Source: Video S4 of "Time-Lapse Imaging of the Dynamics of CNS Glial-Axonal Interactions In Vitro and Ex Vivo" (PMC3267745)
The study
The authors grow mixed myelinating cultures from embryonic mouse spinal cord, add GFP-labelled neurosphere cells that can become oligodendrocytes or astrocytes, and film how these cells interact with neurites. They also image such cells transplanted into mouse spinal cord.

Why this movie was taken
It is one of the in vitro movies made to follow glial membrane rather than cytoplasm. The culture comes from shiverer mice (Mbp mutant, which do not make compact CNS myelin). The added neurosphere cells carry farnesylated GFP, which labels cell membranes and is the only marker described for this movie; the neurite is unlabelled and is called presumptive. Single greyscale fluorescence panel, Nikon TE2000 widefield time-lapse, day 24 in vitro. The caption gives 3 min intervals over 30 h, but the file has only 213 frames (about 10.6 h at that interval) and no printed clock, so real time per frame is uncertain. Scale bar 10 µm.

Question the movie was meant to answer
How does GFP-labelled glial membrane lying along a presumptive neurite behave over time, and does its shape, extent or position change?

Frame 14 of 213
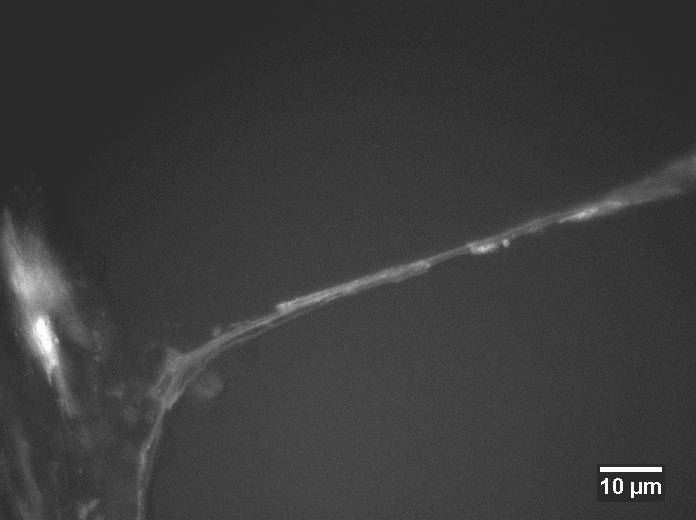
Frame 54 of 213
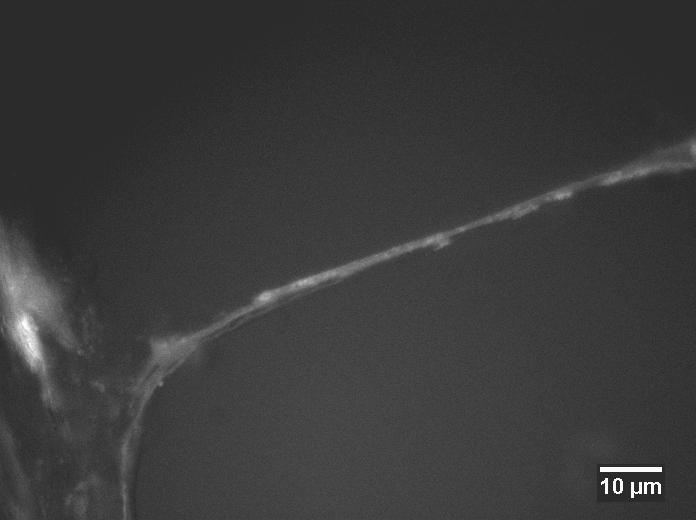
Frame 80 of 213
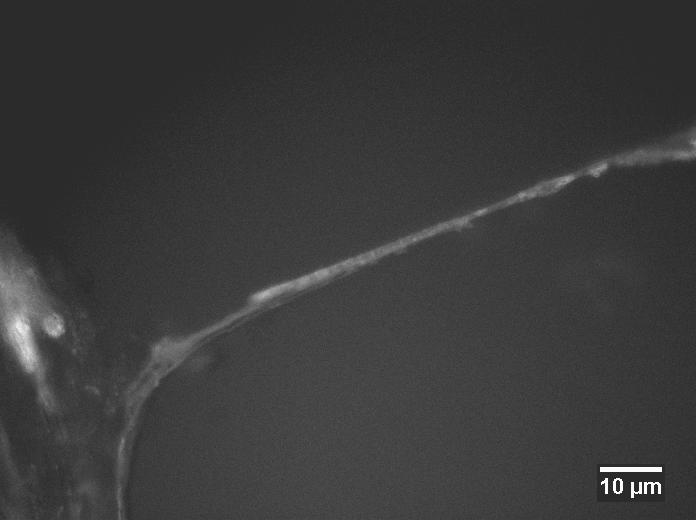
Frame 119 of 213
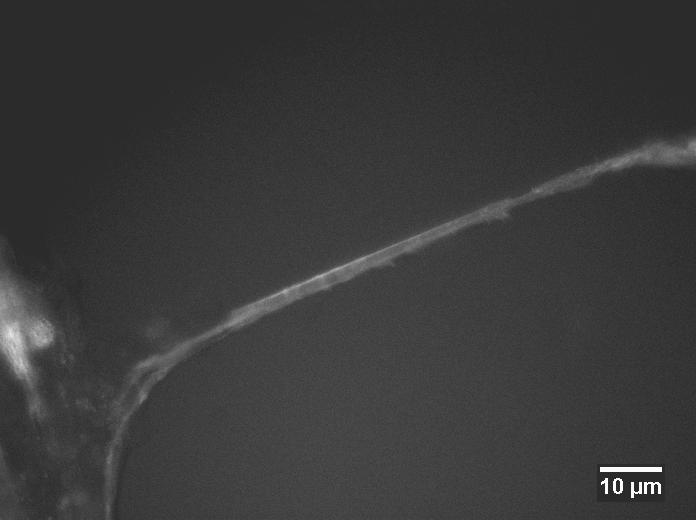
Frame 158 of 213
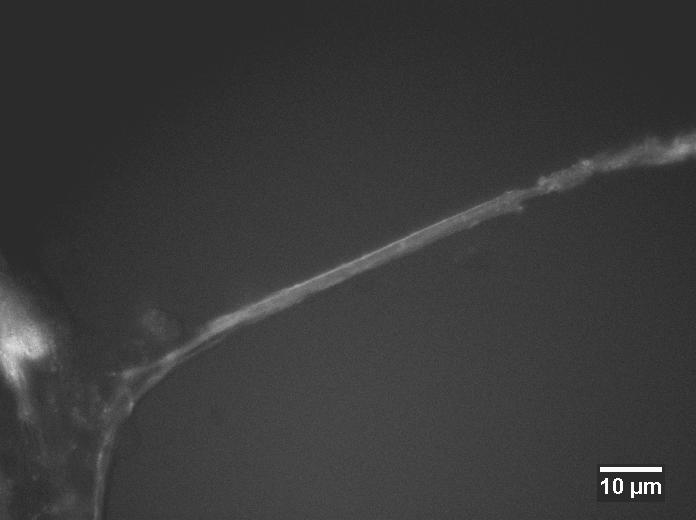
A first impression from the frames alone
One glial segment more than doubles in length, mostly at its outer end, and its summed membrane signal rises too. Frames: the stretch grows from about 25 µm early on to about 54 µm by frame 158 and then plateaus. Its near-bend end holds for the first half while the outer end advances. Per the notes, summed farnesylated-GFP signal stays nearly flat to about frame 40 and then roughly doubles. Established: CNS myelin sheaths can elongate by adding membrane, and shiverer glia still contact axons without MBP. Inference: an early phase of unfolding gives way to net membrane delivery, biased to one end. If so, lateral extension of a sheath-like segment can proceed for hours before or without compaction. The genotype and type of the added glial cell are not stated, so an MBP-independent reading is not secured.

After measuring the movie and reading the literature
One glial membrane segment lengthens; its gap persists
One membrane segment made by an added glial cell grew from about 24 to 60 micrometres over roughly 14 hours while the segment beside it moved away and the gap between the two narrowed but stayed visible, although the paper says such segments joined.

How a myelin-like sheath lengthens, by creeping at its edges or by expanding from within, is an open and useful question. This movie offers one segment, with one neighbour, and no label on the axon, so it can describe the growth but not settle its mechanism.

The growth is real. The segment went from 23.8 µm to 55.3 µm by frame 158 and 60.5 µm at the end. Its summed signal was flat to about frame 40, then rose to 2.2-2.4 times its start while the dim gap beside it stayed constant to frame 150. That argues against a general brightness or focus change. It does not prove new membrane: signal over the whole fibre in view rose only 15% and the outer pieces lost signal.

The first reader's outer-end bias is not clear. Both ends move apart, and the near-bend end keeps its distance from the bend for about 100 frames because the bend moves too. Growth slows after frame 158 but does not stop.

The clearest addition concerns the neighbour. It moves outward, and the gap narrows from about 7 to 4 µm but is present in 15 of 15 sampled frames. The paper says the cuffs joined after about 2 h, yet its own Figure 6F shows the gap. Only a small bead appears to merge.

Whether the segment grows from within is less certain. Texture inside it spreads in 15 of 15 fits, but only 9 exclude zero and the rate depends on the lag used; simulated tip growth gives none. Video S5, the only other testable elongation, is mixed: its tip moves faster than the texture behind it, which favours tip advance. I put partly distributed growth at about 0.45. Pushing of the neighbour is untested, and in frames 41-76 the outer material moved faster than the segment's end, which a push alone cannot do. Retracting tissue also contributes.

The GFP cells were wild type, so MBP-independent growth is not supported. Figure panels match frames at about 4 min each, about 14 h in all, which differs from the caption.

Membrane insertion within sheaths during elongation is known (PMC9508103), as are sheaths that push back neighbours after ablation (cited in PMC6252314). What is left as new is a measured single case and a correction to the joining account. An axon label and bleached marks along the segment would decide the mechanism.

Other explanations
1. Stretch of the whole bundle by retracting tissue, about 0.25 as the main cause. For: the bend moves about 65 px left; outer material moves faster than the segment's end in frames 41-76. Against: signal doubles and the gap does not widen.
2. Tip extension over a fixed neurite, about 0.25. For: S5 tip outruns its texture; 6 of 15 strain intervals include zero. Against: the other 9, and flanks that move with the ends.
3. Main cuffs joining, as the paper says, under 0.1. For: the gap halves, its floor rises and a bead merges. Against: the dip is present in 15 of 15 sampled frames and in Figure 6F.
4. Focus, bleaching or display: under 0.05 for the length, about 0.15 that the signal gain is seriously overstated.
5. Astrocyte rather than oligodendrocyte membrane: not excluded. The same group filmed farns-GFP astrocyte-like processes lengthening on neurite bundles.

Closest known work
PMC3267745 (source, opened) is nearest: the same movie with extension described; what is left is the measurement and the gap that persists where joining was claimed.
PMC9508103 (opened at passages): vesicle fusion within sheaths is needed for sheath elongation; same idea of membrane delivery inside the sheath; no texture or neighbour measurement in the passages read.
PMC6252314 (review, opened at passages): cites Auer et al. 2018 (not opened), where neighbours grow into a gap after ablation and a new sheath can 'push back'; differs in being zebrafish, after ablation.
PMC5760505 (review, opened at passages): mechanically driven Schwann-cell sheath elongation with insertion points along the sheath; differs in being peripheral nerve and partly a model.
PMC4024314 (opened): astrocyte-like farns-GFP processes lengthening on neurite bundles.
PMC6912162, PMC10198724, PMC7523326: search abstracts only.

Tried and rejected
Clear outer-end bias: not supported. Complete joining of the main cuffs: not supported. Global brightness or focus as cause of the doubling to frame 150: not supported. MBP-independent elongation: not supported, added cells are wild type. Strict plateau: not supported. S5 as a repeat of distributed growth: withdrawn, because its tip outruns its texture. Pushing as the stated cause: withdrawn (frames 41-76). First S5 axis fit failed and was replaced. Conservation of total signal could not be tested because material crosses the field edge.

